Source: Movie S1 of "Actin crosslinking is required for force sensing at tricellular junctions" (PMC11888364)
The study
The authors ask how actin networks at cell junctions respond to mechanical force in the epithelium of living Drosophila embryos (stage 7-8, during axis elongation). They focus on tricellular junctions, where three cells meet, and on the actin crosslinker Fimbrin.

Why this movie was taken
A laser was used to ablate the apical cortex of one cell, a way of changing the tension on its junctions. The embryo is wild type. Left panel, green: Fimbrin-YFP. Right panel, magenta: E-cadherin-mCherry, an adherens junction protein. Both panels should show the same field. The full image is 40 x 20 µm, so each panel is about 20 x 20 µm. The printed clock runs from 0 to 165 s over 12 frames, about 15 s apart if evenly spaced. 0 s is not the laser cut but the later time of maximal area expansion; the paper calls the filmed period the contraction phase. The ablated cell is not marked.

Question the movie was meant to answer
What happens to cell shape and to the amount and location of Fimbrin, including at tricellular junctions, after apical ablation?

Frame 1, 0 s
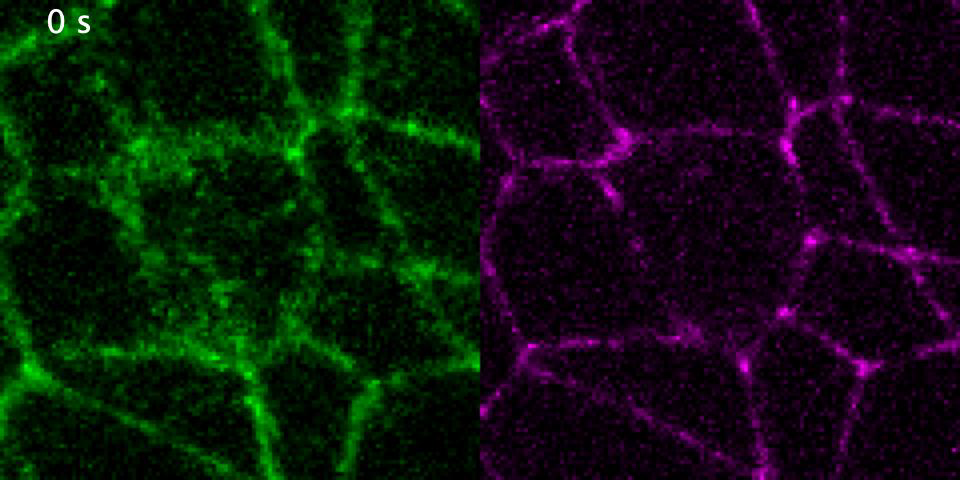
The germband epithelium is a sheet of cells joined near their apical surfaces by E-cadherin, which couples neighbouring actomyosin cortices. Myosin pulling on these junctions drives the cell rearrangements that elongate the body axis. Pull converges at tricellular junctions, where three cells must stay attached while their edges remodel. Fimbrin crosslinks actin filaments into tight bundles, so its level and position bear on how well an actin network transmits or resists force, though Fimbrin-YFP reports the crosslinker rather than actin or tension itself. Cutting one apical cortex removes its pull; neighbours can then stretch the cell until its cortex recovers and contracts.

The tissue is now at that turning point, maximal expansion. The large central cell is probably the ablated one. Fimbrin lies in broad, patchy bands along its margin and partly over its apex, whereas many surrounding edges carry narrower lines, with enrichment at some vertices. This suggests a cortical network is already reassembling, but without a pre-cut frame I cannot say what is new. E-cadherin still outlines most of the cell, yet fades along much of the border with one large neighbour, where Fimbrin persists. That gap could mean junction damage, bleaching by the laser, or a junction displaced out of focus.

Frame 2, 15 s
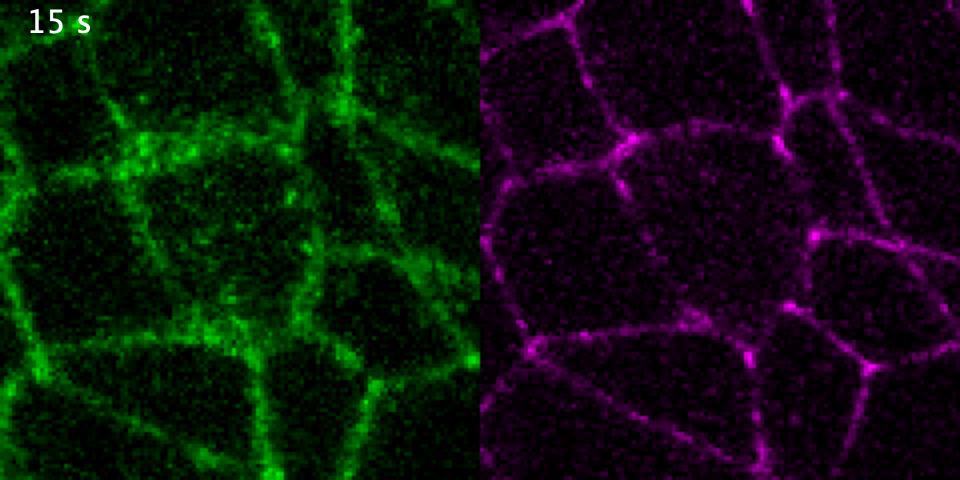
The wounded cell is already contracting while its cortex reorganizes. The area enclosed by its junctions falls from about 57 to 52 µm², as the border with the large neighbour and the lower side shift inward by roughly 0.4-0.5 µm. The opposite edge moves outward by about 0.2 µm, partly with the tissue beyond it, and the faintness of the neighbour's border at 0 s leaves some uncertainty in the total.

Fimbrin scattered in patches over the lower apex thins out, while the border with the large neighbour sharpens from a ragged band into a narrower line, and Fimbrin becomes more concentrated at the ends of that border and along the opposite edge. Crosslinked actin is probably being gathered from the apical surface toward the junctions, perhaps by returning myosin flow; local assembly or a small change in focus could look similar.

E-cadherin appears as faint puncta along the weak border, in line with Fimbrin. This makes a lasting loss of contact there less likely, though adhesion remains sparse. Fimbrin redistribution therefore accompanies the start of shape recovery; the movie does not show it coming first.

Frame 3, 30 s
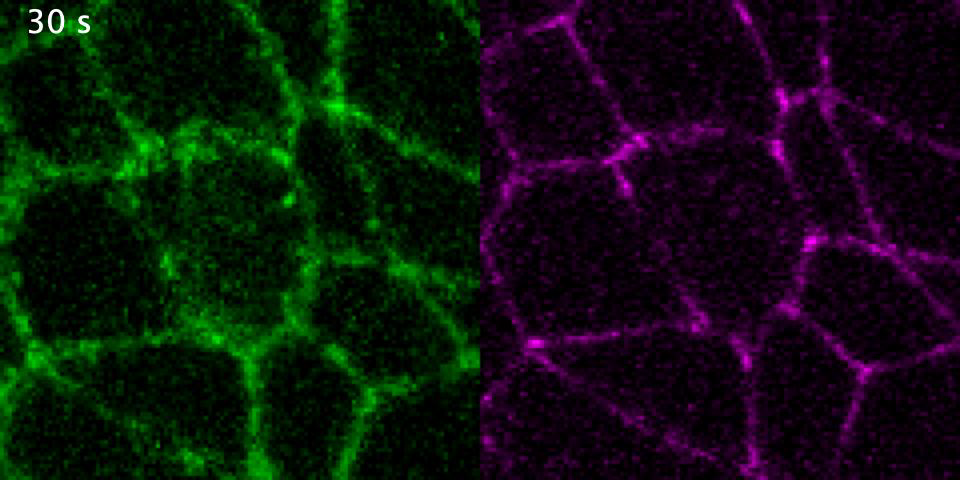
The wounded cell keeps contracting, now from most of its margin. Its junctional area falls from about 52 to 48 µm²: the upper edge, the side opposite the large neighbour and the neighbour's border each move inward by about 0.2 µm, whereas the short lower edge hardly moves. Distant vertices drift by a little over 0.1 µm, so shared motion explains only part of this.

Fimbrin becomes more uneven around the margin. The broad upper band resolves into separate clusters, with a compact one at the upper corner away from the large neighbour. Along the border with that neighbour, the line seen at 15 s breaks into a central patch and weak remnants, so the sharpening I described there was not a lasting consolidation. Myosin may be pulling the recovering actin network into clumps, though turnover or slight focal change could contribute.

E-cadherin becomes easier to follow on the opposite edge and at the lower end of the weak border, whose middle remains sparse. Contacts therefore appear to hold as the cell shrinks. Fimbrin marks some vertices strongly, but there is no uniform rise at all of them.

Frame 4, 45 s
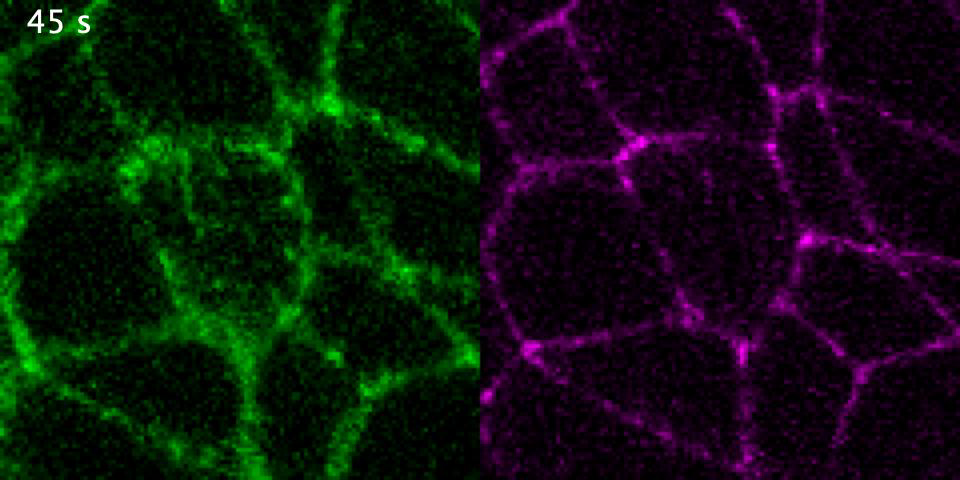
The wounded cell contracts steadily while rebuilding a more continuous cortical rim. Its junctional area falls from about 48 to 45 µm², mainly because the side opposite the large neighbour moves in by about 0.3 µm and the upper edge by 0.2 µm; the neighbour's border stays put. Fimbrin joins into a curved band along that advancing opposite side. On the neighbour's side, the isolated patch extends into a line running down to the lower corner, while the upper part of that border stays nearly bare. Crosslinked actin is probably reconnecting segments of the junctional cortex so that tension can pass between vertices.

From the upper edge, a thin Fimbrin strand, only hinted at before, now reaches into the apical region. It may be an actin bundle linking the recovering medial cortex to the junctions; E-cadherin does not trace the same line, which makes a folded junction less likely.

E-cadherin on the weak border strengthens toward the lower corner but still leaves a gap of about 2 µm in its upper half, so adhesion is not yet restored. Fimbrin stays clustered near the upper corner beside the large neighbour but is diffuse around the lower ones, so vertex enrichment remains uneven.

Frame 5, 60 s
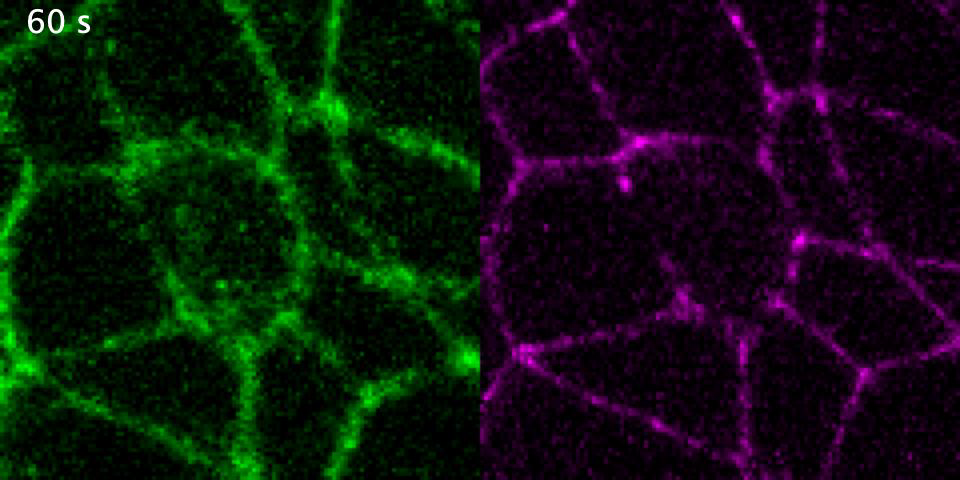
The wounded cell keeps contracting as its cortex draws into a rim. Its junctional area falls from about 45 to 41 µm². The upper edge, the lower edges and the side opposite the large neighbour each move inward by 0.2-0.3 µm, while the border with that neighbour hardly shifts. Fimbrin now runs almost unbroken along the upper and opposite edges, and the apical strand is gone, leaving only a few puncta. That strand was therefore a short-lived structure, probably a bundle; its actin may have been disassembled or pulled into the rim.

Around the lower corners, Fimbrin changes from a diffuse haze to more distinct accumulations where neighbouring edges meet. Crosslinked actin may be gathering where returning tension converges, though tension is not measured here and the upper corners change less.

E-cadherin on the weak border is reduced to a short stub below and a punctum near the upper vertex, with a gap of nearly 3 µm between them and Fimbrin also sparse there. The contact may be losing adhesion or drifting out of focus.

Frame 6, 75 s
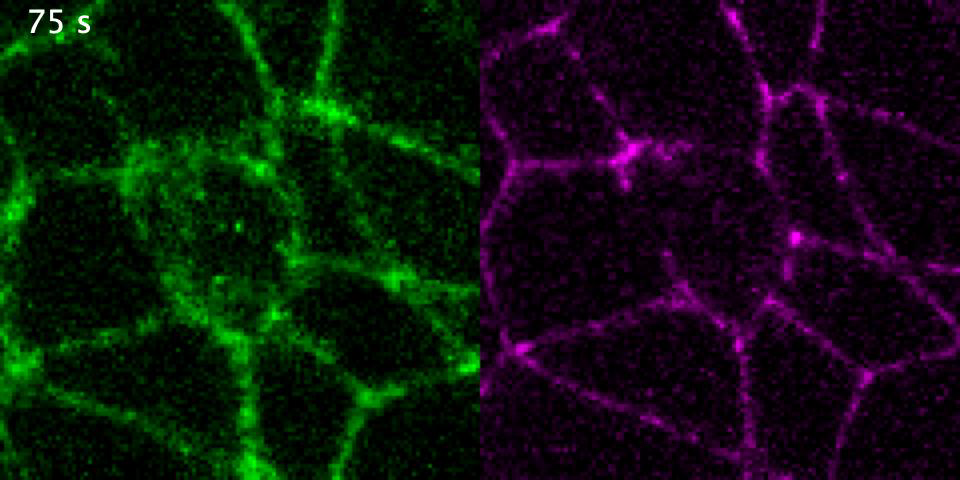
The wounded cell keeps shrinking while its cortex reorganizes. The upper edge and the side opposite the large neighbour both move inward by about 0.25 µm, and the lower edges by 0.1-0.2 µm, whereas the corners on the neighbour's side stay nearly fixed. The area falls from about 41 to roughly 36 µm², although the neighbour's border is too faint to place this closely.

The rim formed by 60 s does not last. Fimbrin breaks up along the upper edge and thins on the opposite side, leaving accumulations near its corners. Diffuse Fimbrin now reaches from both ends of the weak border and spreads over the adjacent apex. Crosslinked actin is probably being disassembled and rebuilt as the cortex pulls, though a small tilt or focal change could also broaden these bands.

E-cadherin frays into puncta along the upper edge but becomes easier to follow along the lower edges. On the weak border, the isolated upper punctum now joins its vertex as a short stub, while the middle stays sparse. Adhesion therefore persists at both ends, but a continuous contact is not restored. Fimbrin enrichment at vertices remains uneven.

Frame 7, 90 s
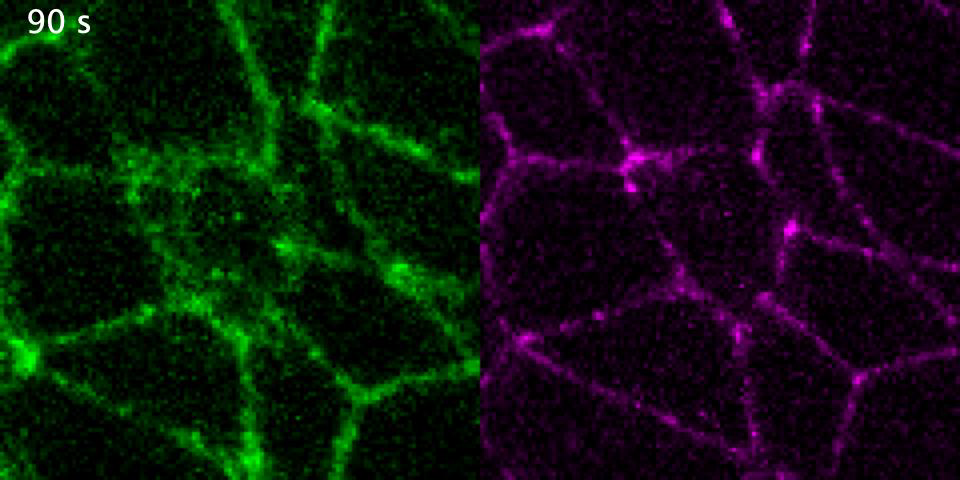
The wounded cell contracts mainly along its border with the large neighbour, and E-cadherin there begins to join up. That border shortens by about 0.8 µm, to some 5.5 µm, as its lower corner rises and its upper corner moves down; shared drift is only about 0.1 µm. The area falls to about 33 µm². The cell's very short contact with the small neighbour at the upper corner is shrinking too, from 1.3 µm at 60 s to 0.8 µm, so the two vertices at its ends are approaching each other.

E-cadherin forms a faint, nearly straight line along the lower half of the weak border, and its gap narrows from nearly 3 µm to less than 2 µm. This makes the adhesion loss I raised at 60 s less likely; the contact was probably sparse or partly out of focus, and shortening may now be compacting the E-cadherin that remained.

Fimbrin follows that border as a thin, patchy line and gathers near its lower corner. It fades along the lower part of the opposite side and at the adjacent lower corner, but concentrates at the vertex midway along that side. Crosslinked actin is probably still turning over segment by segment, with no uniform vertex enrichment.

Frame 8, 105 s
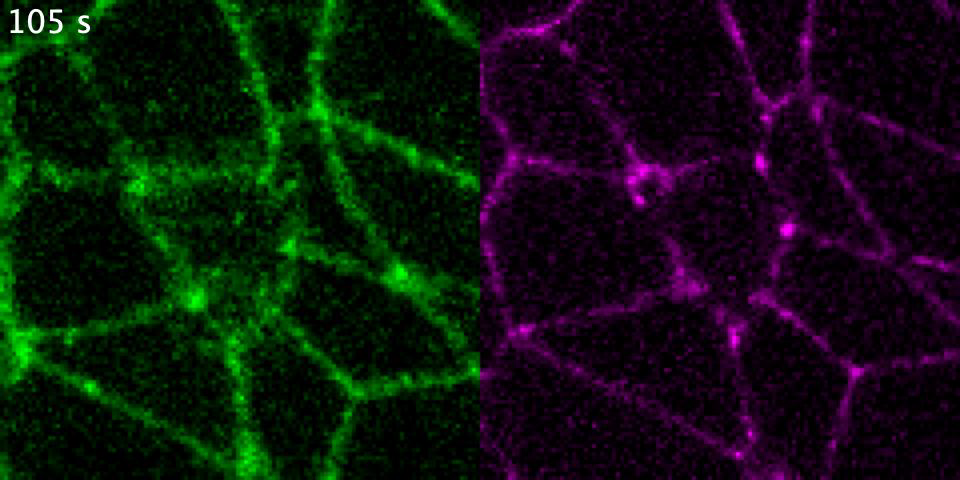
The wounded cell's upper side now moves inward while its lower corners stay almost still, so contraction continues from a different side. The upper edge descends by roughly 0.5 µm and the area falls from about 33 to 29 µm², while distant vertices do not move.

Fimbrin in the apical haze thins and becomes concentrated on the border with the large neighbour, forming an unbroken line that ends in compact foci at both corners. The lower focus is striking: a broad patch condenses into one bright spot while the adjoining short lower edge dims. Myosin flow or local bundling could be gathering crosslinked actin at this vertex. Sharper edges elsewhere suggest a focal change contributes, and this single gain does not establish a general vertex response.

E-cadherin curls into a partial ring about 1 µm wide at the upper corner, where the membrane may be buckling or the junction locally parting as the short contact with the small upper neighbour continues to close. The upper-middle part of the weak border still lacks E-cadherin, but the gap has narrowed a little further, to about 1.4 µm, so the recovery seen at 90 s is holding.

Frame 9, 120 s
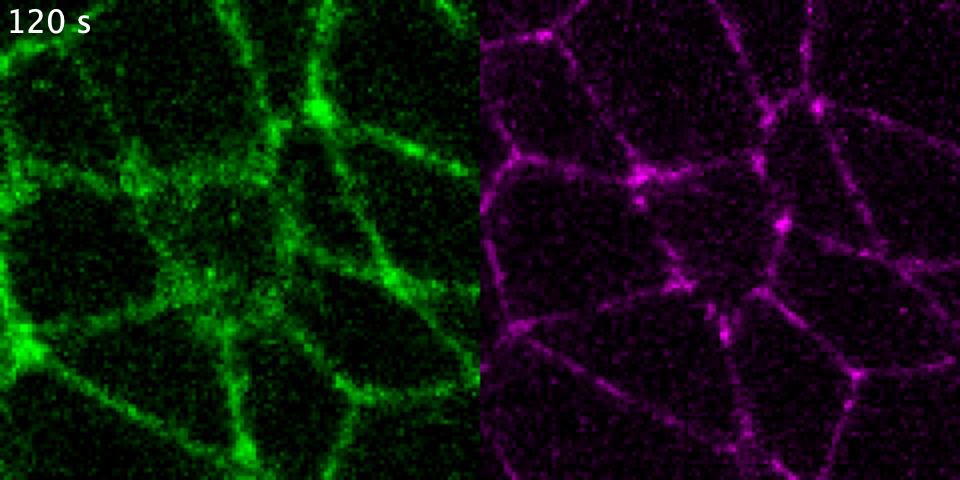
The wounded cell nearly pauses in shape, but its crosslinked actin loosens from the corners. The Fimbrin focus that formed at the lower corner beside the large neighbour at 105 s disperses into a broad patch over the adjacent apex, and Fimbrin at the vertex midway along the opposite side also loses its compact peak. E-cadherin at both sites stays compact, and Fimbrin is sharp or brighter at several vertices away from the wound, so a field-wide focal change is unlikely, though local doming of the apex could contribute. Bundles there are probably being dismantled or spread back into the apical cortex. The strong focus at 105 s was therefore a short-lived gain, not lasting reinforcement.

At the upper corner, the E-cadherin ring closes into a compact junction and the upper edge becomes more continuous. That favours transient buckling or a brief parting over lasting rupture. The weak border still has a gap, and the lower corners rise only about 0.2 µm, too little to show clear contraction.

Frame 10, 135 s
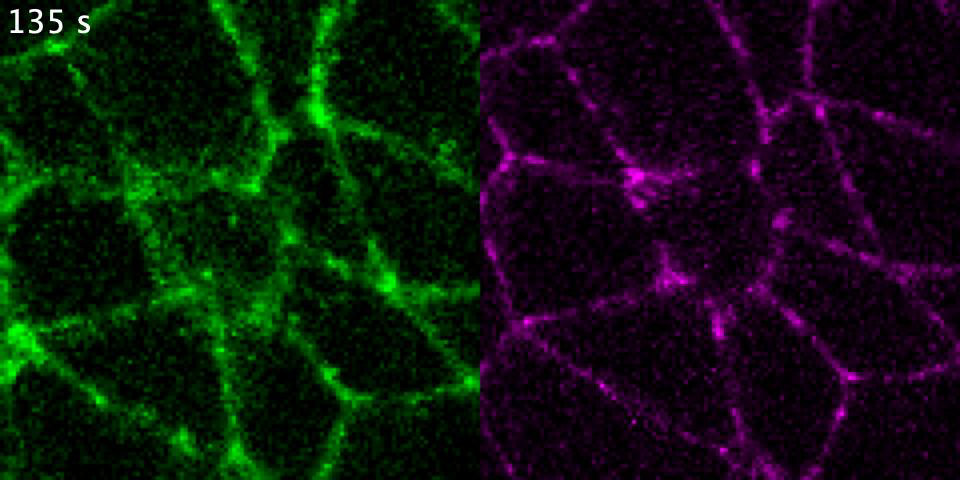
The wounded cell gathers crosslinked actin back toward its junctions with little contraction. On the side opposite the large neighbour, Fimbrin condenses into compact foci at the upper corner and the midway vertex, reversing the loss at the latter by 120 s. At the lower corner beside the large neighbour, the broad patch narrows into a short band along the junction rather than re-forming the 105 s focus. Myosin pulling on the medial cortex, or local bundling, could produce this; Fimbrin remains diffuse over the lowest part of the apex, so the response is not uniform.

The short contact with the small neighbour at the upper corner has now closed to a point: it measured about 0.5 µm at 120 s and is now near the limit of what can be resolved, so four cells appear to meet there. This resembles the first half of a neighbour exchange, but no new contact is seen. E-cadherin below that corner splays into a small triangle, so the closure of the ring I described at 120 s was temporary, and the upper edge becomes discontinuous again. The weak border still has a gap of under 1 µm, bridged by Fimbrin. The lower corner beside that neighbour shifts outward by about 0.3 µm, so Fimbrin's return to vertices is not matched by clear cell shrinkage.

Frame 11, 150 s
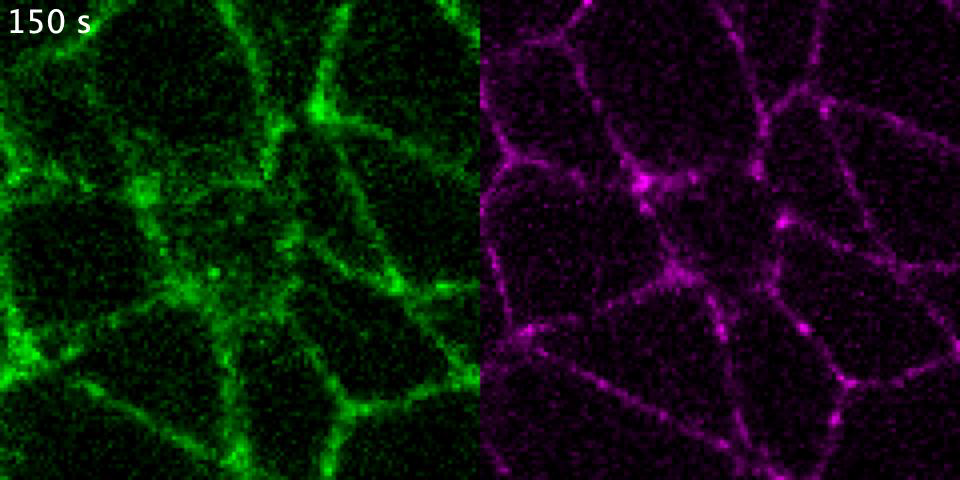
The border shared with the large neighbour closes up and moves into the wounded cell. Both its corners shift inward by about 0.3 µm, reversing the lower corner's outward move at 135 s, while distant vertices stay nearly fixed. The opposite side does not follow, and its lower corner moves outward by up to 0.5 µm, so the cell shifts and deforms more than it contracts.

E-cadherin draws together at the splayed upper corner and nearly bridges the weak border through a thin stretch above the lower corner. The remaining gap is about 0.4 µm, half that at 135 s, which fits the steady recovery since 75 s and suggests that contact is being re-established, though the upper edge remains incomplete.

Fimbrin condenses into a compact patch at that upper corner but spreads into a softer patch at the lower one. Its foci at the opposite upper corner and midway vertex weaken, so their 135 s gain was temporary. Crosslinked actin is probably turning over vertex by vertex as local pull changes; slight focal change may contribute to the softer signal.

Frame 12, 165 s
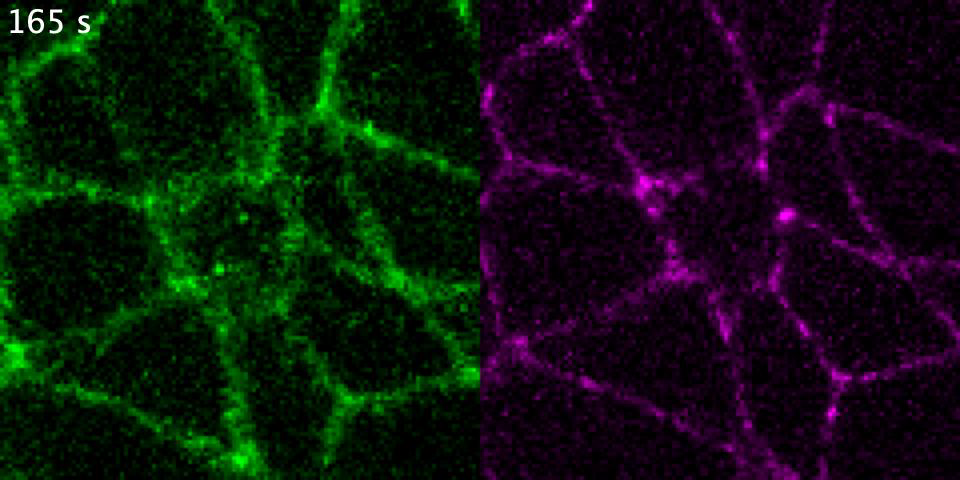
The wounded cell ends the movie rebuilding its contact with the large neighbour without contracting. Its corners move no more than about 0.3 µm and its area stays near 25 µm². The compact Fimbrin patch at the upper corner spreads into a narrower line along the border, while the soft patch at the lower corner sharpens. Crosslinked actin is probably passing between vertex and edge as cortical pull fluctuates.

The neighbour's own upper edge becomes continuous in both Fimbrin and E-cadherin, perhaps a taut junction, though a slight focal change could also bring it into view. E-cadherin opens again at the upper corner and leaves a small gap below it, where Fimbrin is continuous, so adhesion there still lags a little behind Fimbrin. On the opposite side, E-cadherin is compact at the midway vertex while Fimbrin stays diffuse.

Across this contraction phase, most Fimbrin gains at the wounded cell's vertices appear and fade within one or two frames. The midway vertex is the exception: its Fimbrin builds up from 60 to 105 s and then recedes. Vertices a cell or more away brighten at least as much in the same period, so these gains cannot be tied to the wound. Without a pre-cut frame, the movie cannot show whether ablation changed the average level there.

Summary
E-cadherin couples cortical actomyosin between epithelial cells, and Fimbrin bundles the actin that carries this pull. After apical ablation, a cortex that recovers can contract and draw its neighbours inward. The wounded cell does so from the first interval. Its junctional outline, bowed edges included, encloses about 57 µm² at 0 s, 45 at 45 s, 33 at 90 s, 27 at 120 s and 25 at 165 s; straight lines between vertices give about 48 falling to 25. The cell therefore loses half or slightly more of its apical area, at some 4 µm² per 15 s until 105 s, then slows nearly to a stop. Neighbours stretch inward with it, and distant vertices move much less. Its short contact with one small upper neighbour shrinks from 1.5 µm to a point by 135 s.

Fimbrin starts in broad, patchy bands, forms a fuller rim at 45-60 s, and breaks up by 75 s. It then shifts between vertices, edges and apex. A corner focus at 105 s disperses by 120 s. On the border with the large neighbour, E-cadherin has a gap of 2-3 µm at 45-75 s that narrows in every later step to about 0.4 µm, while Fimbrin becomes essentially unbroken there from 105 s. Attachment is patchy at first and recovers rather than being lost.

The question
The movie answers partly. For shape it is clear: the presumed ablated cell contracts steadily between 0 and 105 s, then little after 120 s. For Fimbrin location it is suggestive: the crosslinker reorganizes into a cortical rim at 45-60 s, and individual tricellular junctions gain it, mostly briefly (105, 135 and 150 s), one over 60-105 s. On average, Fimbrin at the wounded cell's vertices rises only about a tenth and returns, while vertices a cell or more away rise by about a third before falling back, so no wound-specific gain is seen in this one cell. For Fimbrin amount relative to the intact state it does not answer: there is no pre-cut frame or intact control, and bleaching and focus affect intensity. The two panels are also offset by 0.7-0.9 µm, which limits claims about which protein lies where at finer scale. A modest average increase at tricellular junctions could still exist across many cells. Myosin is not labelled here; in the companion wild-type myosin movie it builds up around the ablated cell from about 40 s and more than doubles by 140 s, which fits, but does not prove, a myosin-driven contraction.

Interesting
1. The contraction is uneven. The border with the large neighbour shortens from about 8 to 4 µm, the upper edge from 7 to 5 µm, and the upper part of the opposite side from 4 to 2.4 µm, while the lower part of that side and the short lower edge barely change; one very short contact collapses to a four-cell point. Planar-polarized myosin might bias recovery, and strong recovery might push neighbours toward an exchange (fairly sure of the pattern, unsure of the cause). Test: image myosin with the body axis marked, and follow the point for new contacts.

2. Some vertices one cell away keep strong Fimbrin from 45 to 150 s, often brighter than those of the wounded cell. They may bear transmitted load, or simply be enriched anyway (low confidence in a wound response). Test: measure Fimbrin by distance before and after ablation, and probe tension by vertex recoil.

3. E-cadherin on the weak border roughly doubles per length as the border halves, while its summed signal stays about constant. Existing E-cadherin is probably compacted rather than newly delivered (moderate confidence; bleaching could hide delivery). Elsewhere in the germband, medial myosin raises junctional E-cadherin [PMC6258672], so added E-cadherin remains possible. Test: photoconvert E-cadherin on that border and follow old and new protein.

